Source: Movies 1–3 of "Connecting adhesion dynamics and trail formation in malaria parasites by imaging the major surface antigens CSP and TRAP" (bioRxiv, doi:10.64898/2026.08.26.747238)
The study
The authors film Plasmodium berghei sporozoites, the slender stage injected by mosquitoes, on glass. They use orbital ring TIRF microscopy, which evenly excites only fluorophores close to the glass, to follow surface proteins during gliding motility. Antibody staining had already found the abundant, GPI-anchored circumsporozoite protein (CSP) in trails behind gliding sporozoites.

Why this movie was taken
To watch CSP live in untreated parasites. The sporozoites, from mosquito salivary glands, carry an additional copy of CSP fused internally to GFP, alongside normal CSP. Only the GFP signal is shown, in inverted grey: darker means more CSP-GFP near the glass. The three panels side by side are separate recordings of different fields, most likely Movies 1, 2 and 3 from left to right. Parasites are in medium with 3% BSA. Frames are 0.5 s apart; the printed clock (min:s) runs from 00:00 to 00:34. Scale bar 5 µm in each panel; the magnification differs between panels.

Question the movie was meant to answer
What happens to CSP-GFP on and around the sporozoites over time, and does it differ between the three examples?

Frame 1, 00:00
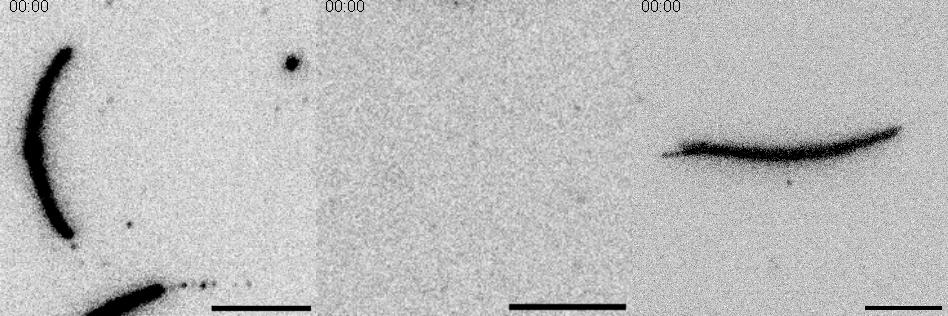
A *Plasmodium* sporozoite is a slender, polarised cell wrapped in a dense coat of CSP. It glides without changing shape much: known work places an actin–myosin motor between the plasma membrane and the inner membrane complex, which pulls transmembrane adhesins such as TRAP rearward while they grip the substrate. Sporozoites on glass typically circle at about 1–2 µm/s. CSP is held only by a GPI anchor in the outer leaflet, so it cannot bind the motor directly, yet it ends up in trails. The movie asks how it gets there: in a continuous sheet, in patches, or from particular sites on the cell.

At the start, the left panel holds a crescent-shaped sporozoite carrying CSP-GFP along its whole length near the glass, consistent with a coat covering the cell. A second parasite, cut off by the field edge, has a row of separate CSP-GFP spots running from its tip, probably material left by earlier gliding. The isolated large spot could be shed membrane or a parasite touching by one end. The sporozoite on the right is straighter, with a thin, fainter extension at one end, possibly a membrane tether or a narrow cell tip. In the middle field no parasite touches the glass, giving a nearly clean background against which any new deposit should show. One frame cannot tell who is moving or which end leads.

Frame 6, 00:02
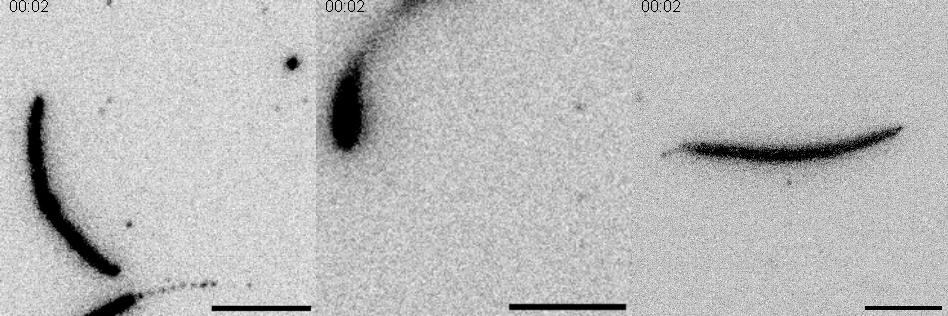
The sporozoite in the left field is gliding: both ends advance about 3 µm in roughly 2.5 s (about 1.2 µm/s) along the curve of its body, with the end nearer the second parasite leading. CSP-GFP stays along its whole length, and the glass it has just vacated shows no obvious continuous sheet. The second parasite withdraws more slowly from its row of spots, and new spots appear on the glass just behind its tip. That tip is therefore its rear, and the spots are CSP being left behind in discrete packets. They may be membrane bits pulled off where adhesion sites resist release.

In the middle field a sporozoite attaches within one frame. CSP-GFP appears abruptly at one end, then the contact enlarges, while the fainter curved stretch is probably the body still held higher above the glass. Which end this is remains unclear.

The right sporozoite makes no net movement, so an adherent, CSP-coated cell need not be gliding.

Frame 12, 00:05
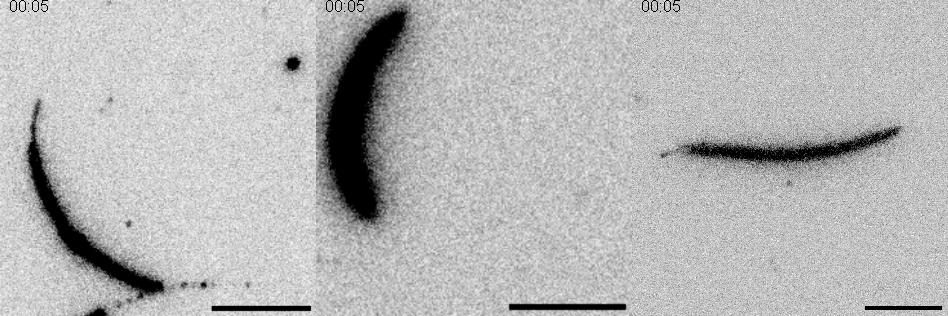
The middle sporozoite goes from one-ended contact to full adhesion, then gliding. CSP-GFP reaches the glass progressively from the first-attached end along the body; that end barely advances for about 1 s, then speeds up to roughly 1.5 µm/s. It leads, so it is the apical end if this parasite glides apical end first, as sporozoites normally do. This order suggests that enough adhesins must engage before the motor moves the whole cell. No CSP deposit is visible behind it yet.

The left sporozoite advances about 2 µm, more slowly than before, reaching the second parasite's spots. Its rear draws into a thin CSP-GFP strand whose far end stays where the rear stood at 00:02. Probably a posterior adhesion has not released, and forward pull is stretching membrane into a tether, although a stretched, tapered cell end could look similar. The second parasite keeps withdrawing, leaving more spots, so such strands may break into beads.

The right sporozoite stays put, its thin extension unchanged.

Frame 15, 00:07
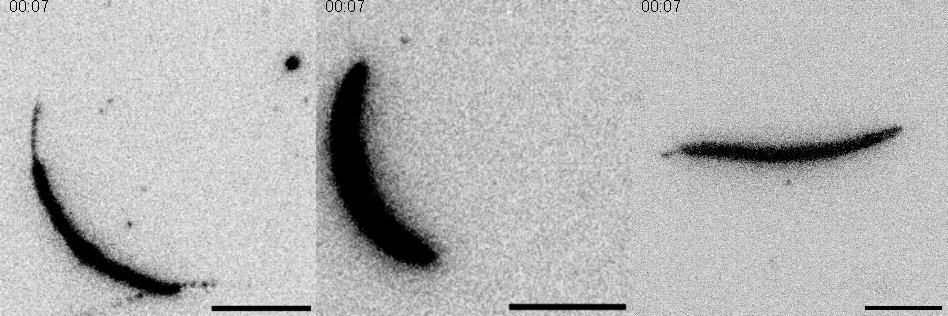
The left sporozoite is pulling away from its own rear strand. Its front advances only about 1 µm in 1.5 s (roughly 0.7 µm/s), while the far end of the strand stays fixed. The strand lengthens to about 3 µm, thins and becomes beaded. This favours an anchored membrane tether over a tapered cell end, and suggests that a continuous strand can turn into the spotted kind of CSP trail seen behind the second parasite, which has now all but left the field. Unreleased rear adhesion could be what slows this cell, though that is a guess.

The middle sporozoite, with no visible tether, glides at about 2 µm/s, its two ends keeping pace along the curve. A faint CSP-GFP spot appears beside the track its rear has just vacated and stays put. It may be a first small deposit, but it shows up only after the rear has passed, so material settling from the medium is also possible.

The right sporozoite remains adherent and stationary, with no new deposit.

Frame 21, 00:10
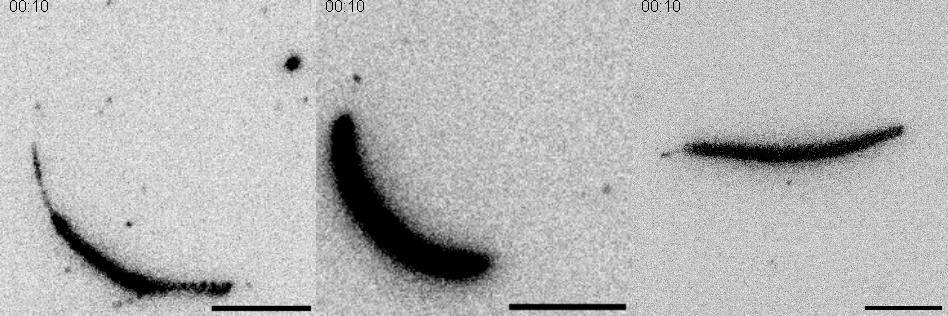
The left sporozoite frees its anchored rear strand in one step. At about 00:08 the strand lets go and its end recoils more than 1 µm within a frame, leaving a small CSP-GFP spot at the old anchor. The end then catches nearer the cell and the strand stretches again to about 3.5 µm as the body advances at about 0.9 µm/s. Fast recoil implies elastic tension, as in a membrane tether, and shows how a spot can be left by detachment. The cell's front now looks weaker and granular over the second parasite's spots, so it has probably lifted partly off the glass.

The middle sporozoite slows from about 1.2 to 0.3 µm/s as CSP-GFP spots appear just behind its rear, ending as one distinct spot. This is its clearest deposit; whether rear adhesion causes the braking is a guess. The earlier faint spot dims but brightens again in the same place at 00:08, so dimming need not mean that a deposit is lost; it may only be swaying away from the glass. Another spot appears on glass no parasite has touched, so some material does come from the medium.

The right sporozoite remains stationary.

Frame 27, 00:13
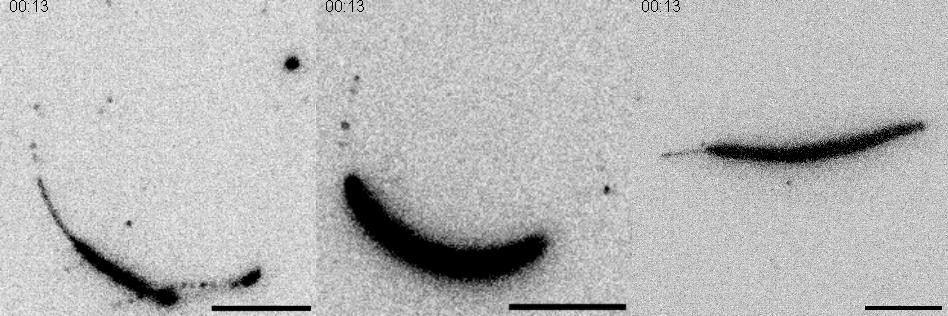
All three parasites now glide while CSP stays behind at their rear ends. The right sporozoite starts moving, advancing about 1.3 µm (roughly 0.4 µm/s). Its faint extension's far end stays fixed while the extension lengthens from about 1.7 to 3 µm, which makes an anchored membrane tether likelier than the narrow cell tip considered earlier.

The left sporozoite's strand holds for about 1.5 s, then yields near 00:12. Its end shifts forward almost 1 µm and leaves small CSP-GFP spots along its former line. Its front touches the glass only by a compact tip patch. The weak stretch behind it travels with the cell, so this part is probably arched off the glass, over older spots.

The middle sporozoite deposits spots directly from its rear, then accelerates from about 0.4 to 1.6 µm/s. This order fits rear adhesions acting as a brake until membrane packets tear off, but does not prove it. CSP thus leaves from the rear, as beads or strands.

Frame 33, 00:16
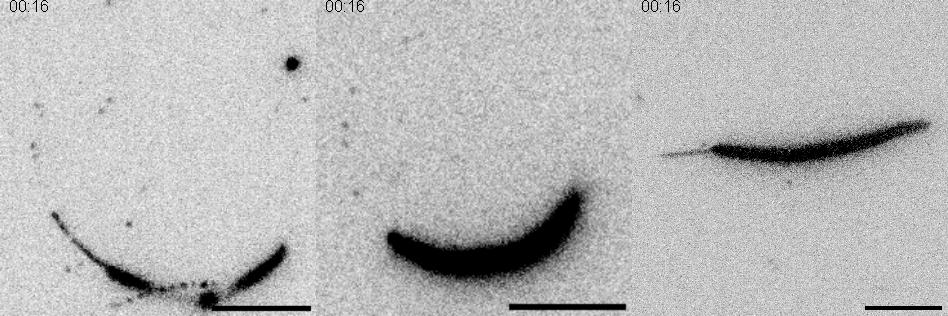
The left sporozoite repeats its catch-and-release cycle: its strand's end snaps forward about 1.7 µm within one frame after 00:13, catches again, then stays fixed while the strand stretches from about 2.4 to 3.7 µm and becomes beaded. No clear CSP-GFP spot marks the former anchor, so some releases are probably clean. The body still advances at about 0.6 µm/s while its rear contact shrinks and its front contact lengthens. Both borders of the lifted stretch stay nearly fixed on the glass, around the second parasite's row of spots, so the cell is gliding through a standing arch. It may be bridging that material, though this is a guess.

The middle sporozoite glides at about 1 µm/s, unevenly, leaving one fixed spot exactly where its rear tip had been, without a visible strand. It barely slows, so packet release need not brake the cell strongly. That spot fades within about 2 s. Near 00:14 the oldest deposit vanishes within half a second while its neighbour, about 0.6 µm nearer the cell, brightens briefly, as if material slid along a remaining connection, although separate detachment is possible. Visible trails may therefore underestimate CSP loss.

The right sporozoite slows to about 0.15 µm/s, its still-anchored tether lengthening only slightly, to about 3.3 µm.

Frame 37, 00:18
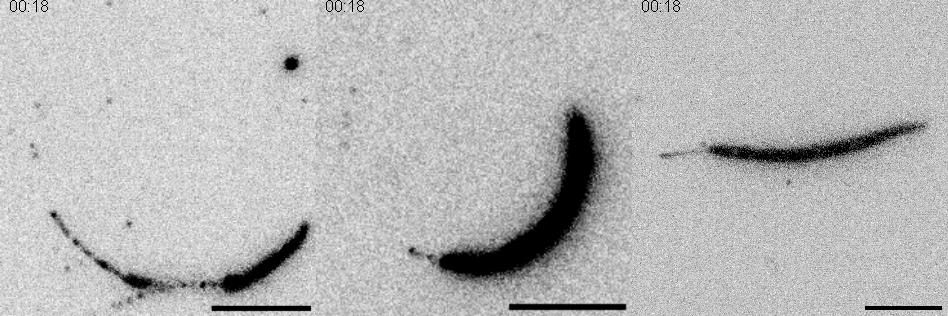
The middle sporozoite now forms a rear strand too, so its spots and the left cell's strands probably come from one process. It glides at about 1.5 µm/s, its front moving less evenly than its rear. At about 00:17 a CSP-GFP spot stays exactly where the rear tip had just been, while a thin, faint strand stretches to about 1.4 µm. The rear keeps its pace, so this anchor is a weak brake at most. It differs from the earlier strandless deposits perhaps only in how soon the membrane breaks.

The left sporozoite's strand holds throughout, stretching from about 3.7 to 4.7 µm and becoming more beaded as the front advances at about 0.75 µm/s. Its front contact lengthens from about 3.3 to 5 µm while its rear contact shrinks, because the cell keeps crossing the same lifted stretch over the second parasite's spots. The large rounded patch at the back of the front contact stays about 4.5 µm behind the leading tip, so it moves with the cell. It is probably the parasite's own thick mid-body touching down as it clears the arch.

The right sporozoite has stalled, its tether still anchored and not lengthening.

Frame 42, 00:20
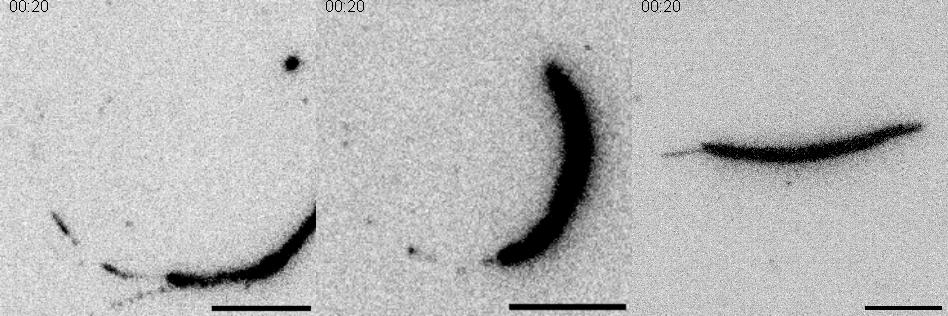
The left sporozoite's long strand tears in the middle rather than letting go at its end. By 00:20 a piece of about 1.8 µm stays at the old anchor, a gap opens, and the near piece still trails from the rear. A stretched tether can therefore shed a whole CSP-GFP segment as well as beads. The body advances about 0.7 µm/s, then its separate front and rear contacts join within one frame, as the arched middle settles onto the glass. Whether that triggered the tear is a guess.

The middle sporozoite's strand breaks within half a second of 00:18, leaving its anchor spot. The rear then slows from about 1.4 to 0.7 µm/s before recovering, further evidence that such an anchor is not the main brake. A short new strand begins at the rear.

The right sporozoite slips back about 0.4 µm at the end, its tether shortening while the far end stays nearly fixed. Elastic tether pull or a reversal of its own motility could explain this.

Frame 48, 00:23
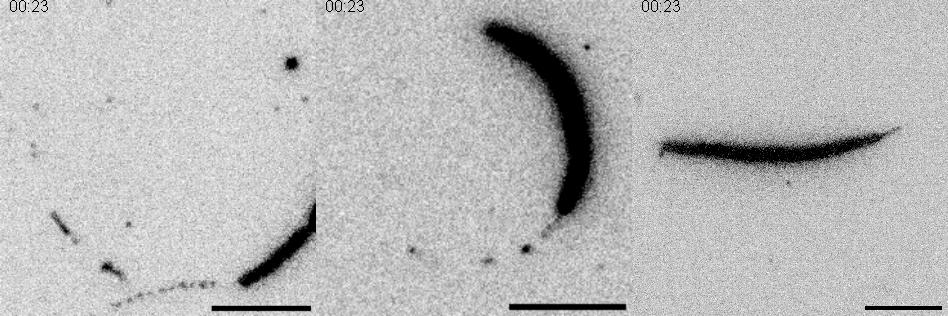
The right sporozoite now moves steadily backward, and a strand forms at its opposite end. It travels about 2.7 µm to its old anchor, at up to 1.5 µm/s, while its tether shortens to a stub that tilts across the direction of travel. From about 00:22 the newly trailing tip catches and stretches into a roughly 1.2 µm CSP-GFP strand as the cell slows. Strands can therefore form at either end, at whichever trails. Tether recoil may have helped start the movement, but the cell is still advancing as its end comes level with the anchor, against the pull of the new strand. Reversed motility is therefore likelier. Sporozoites are known to patch glide, moving back and forth over one adhesion site (PMC8557484).

The middle sporozoite's short strand breaks, leaving a spot. Its rear tip then catches for about 1 s and narrows while the front continues at 0.8–1 µm/s. The neck pinches off, leaving a strong CSP-GFP spot exactly there, and the rear springs forward about 1.2 µm.

The left sporozoite's remaining strand breaks near the cell, leaving a second segment. Its rear then moves at about 1.2 µm/s, uncovering a beaded row, probably largely the second parasite's deposits.

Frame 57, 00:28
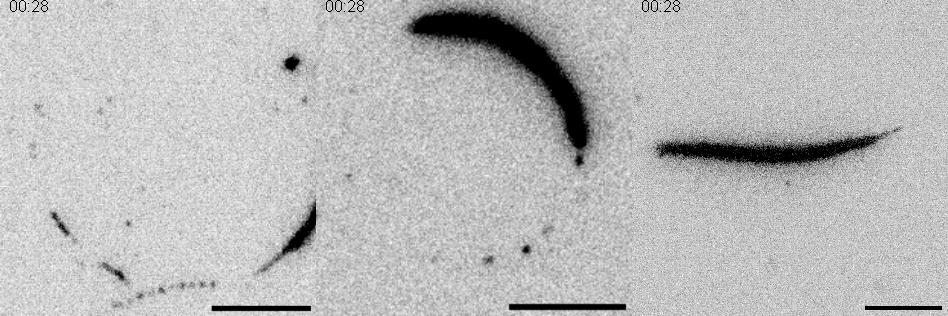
The middle sporozoite repeats its catch-and-pinch step. Its short strand breaks early, leaving a faint CSP-GFP spot. From about 00:24 to 00:25 both ends slow, the front to about 0.3 µm/s, before the front recovers to about 1 µm/s. Near 00:27 the rear alone slows to about 0.4 µm/s before jumping 0.7 µm in half a second. A strong CSP-GFP spot remains exactly where the rear tip stood, still joined by a thin neck. The front was not slowed this time, so rear drag stretched the contact rather than braking the cell. Nearby, blurred material appears briefly and vanishes, probably drifting in from the medium.

The left sporozoite's rear catches again at about 00:25 and draws a new strand to about 1.9 µm. Its shed segments stay anchored and patchy but become no more beaded, unlike the strand while it was being stretched. Beading therefore seems to go with tension.

The right sporozoite creeps on until its end lies about 0.4 µm beyond the old anchor, then stalls. Recoil alone would not carry it past the anchor, so its motor probably drove at least this part. Its newer strand reaches about 1.7 µm without pulling it back, so remaining adhesion probably holds it.

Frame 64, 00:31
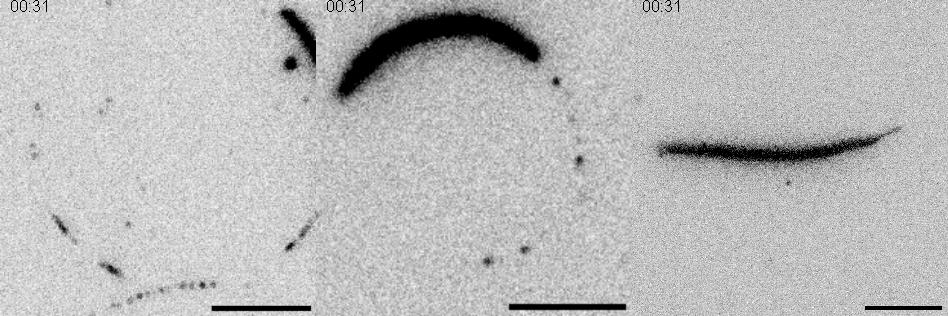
The middle sporozoite keeps shedding CSP-GFP at its rear. The neck to its last strong spot gives way, and a row of faint beads remains on the glass as the cell glides on at about 1.2 µm/s. Near 00:31 both ends slow to about 0.6 µm/s, then surge forward about 1 µm in half a second. A new strong spot stays where the rear tip had just been. Because the front slowed too, this anchor may have braked the whole cell briefly, unlike the previous one.

The left sporozoite's strand slips about 2 µm, then catches. It remains beaded on the glass after the body leaves the field, so whether it is still attached is unknown. A CSP-coated front then enters farther along the same arc at about 1 µm/s, most likely this parasite circling. It passes the isolated large spot, which does not move and is therefore anchored independently.

The right sporozoite remains stalled and its strand neither lengthens nor retracts, so adhesion still balances any pull.

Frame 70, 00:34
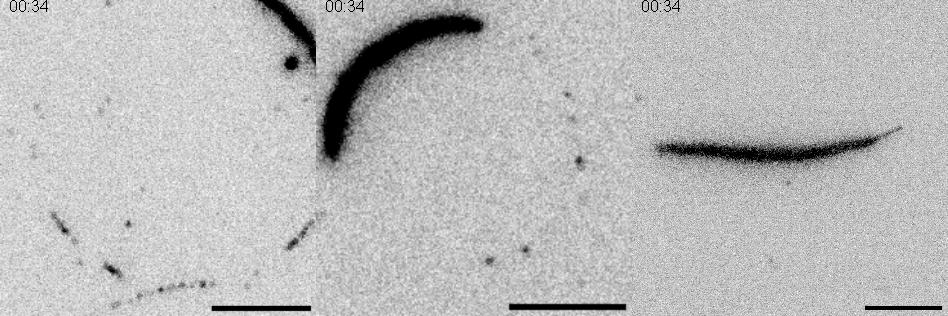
The middle sporozoite keeps gliding at about 0.9 µm/s, its rear slowing to roughly 0.4 µm/s at the end, while its CSP deposits prove unsteady. Near 00:32 the strong spot from 00:31 vanishes within half a second, while an older spot about 0.7 µm farther back along the track, which had dimmed, brightens again. The packet may have recoiled to that older anchor, although detachment would look similar. Another spot left where the rear had stood weakens sharply by 00:34. The recoiled spot also disappears for one frame, then returns in place, so such dips can be deposits swaying off the glass rather than being lost. They are too abrupt for bleaching.

The left sporozoite, if it is the same cell circling, advances along its arc past the field edge. Its strand and shed segments remain anchored, with no clear further beading. The right parasite stays stalled, its strand unchanged.

Together, the examples show CSP lost in packets or stretched strands from the trailing end, with more strand-shedding on the left, more pinched spots in the middle, and reversible, stall-prone movement on the right. Rear adhesion pulling membrane away is the likeliest mechanism, not proven here.

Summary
A sporozoite glides by coupling transmembrane adhesins to an actin–myosin motor beneath its plasma membrane. CSP, GPI-anchored in the outer leaflet, cannot bind that motor directly, but probably leaves with membrane held by rear adhesions. The left sporozoite drew an anchored CSP-GFP strand by 00:05, released it with recoil near 00:08, caught again repeatedly, and left whole segments when the strand broke at 00:20–00:23. From 00:10 to 00:20 part of it stayed lifted over a fixed stretch of glass around the second parasite's spots, as the body glided through this arch. The middle sporozoite attached from one end (00:02–00:05), then circled at about 1–2 µm/s, with slower spells, leaving spots where its rear had been, often after a short neck or strand broke. The right sporozoite stayed put until about 00:10, crept forward stretching a tether, stalled, moved backward at 00:20–00:23 slightly past its old anchor, formed a strand at the opposite end, then stalled again. The bodies remained CSP-coated throughout.

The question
The movie answers this partly. CSP-GFP covers the parasites and is lost from the trailing end as discrete spots or strands, not as a visible continuous sheet. The examples differ in form: long strands and segments on the left (00:07, 00:16, 00:23), mainly pinched spots in the middle (00:23, 00:34), and a persistent tether on the right, later joined by a strand at the other end (00:16, 00:23). Strand breakage leaving spots links these as probable variants of one process. Deposits are not equally stable: some shift, vanish or flicker in place, so a spot that dims is not always lost. Without a membrane marker, the movie cannot show whether CSP leaves within membrane, nor whether it is enriched at shedding sites. One or two cells per field cannot establish frequencies, and some spots arrive from the medium.

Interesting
1. The right parasite formed a strand at either end, whichever trailed (00:16, 00:23). Anchoring may follow movement rather than a fixed posterior site. Because the cell passed its old anchor by about 0.4 µm, tether recoil alone is unlikely; this looks like patch gliding, back-and-forth movement over one adhesion site (PMC8557484). The switch is clear, the motor's part probable. An apical marker, laser cutting of the tether and actin inhibitors would test this.

2. The left parasite's strand grew more beaded while it was stretched (00:16–00:20), but its shed segments did not measurably bead further (00:23–00:34). This fits a pearling instability of membrane tubes that depends on tension. I am fairly sure of the contrast, unsure of the cause. A membrane dye, faster imaging and electron microscopy of the trails could distinguish membrane tubes from protein clusters.

3. The middle parasite's front often kept its pace while its rear caught (about 00:22 and 00:27), but at 00:24–00:25 and near 00:31 both ends slowed. Front and rear adhesion may therefore be partly independent, with variable anchor strength; confidence is moderate. In other work, traction is largest at the rear and speed peaks follow drops in force (PMC12884444). Traction force microscopy with tracking of both ends and of CSP-GFP together would test whether each release leaves a deposit.

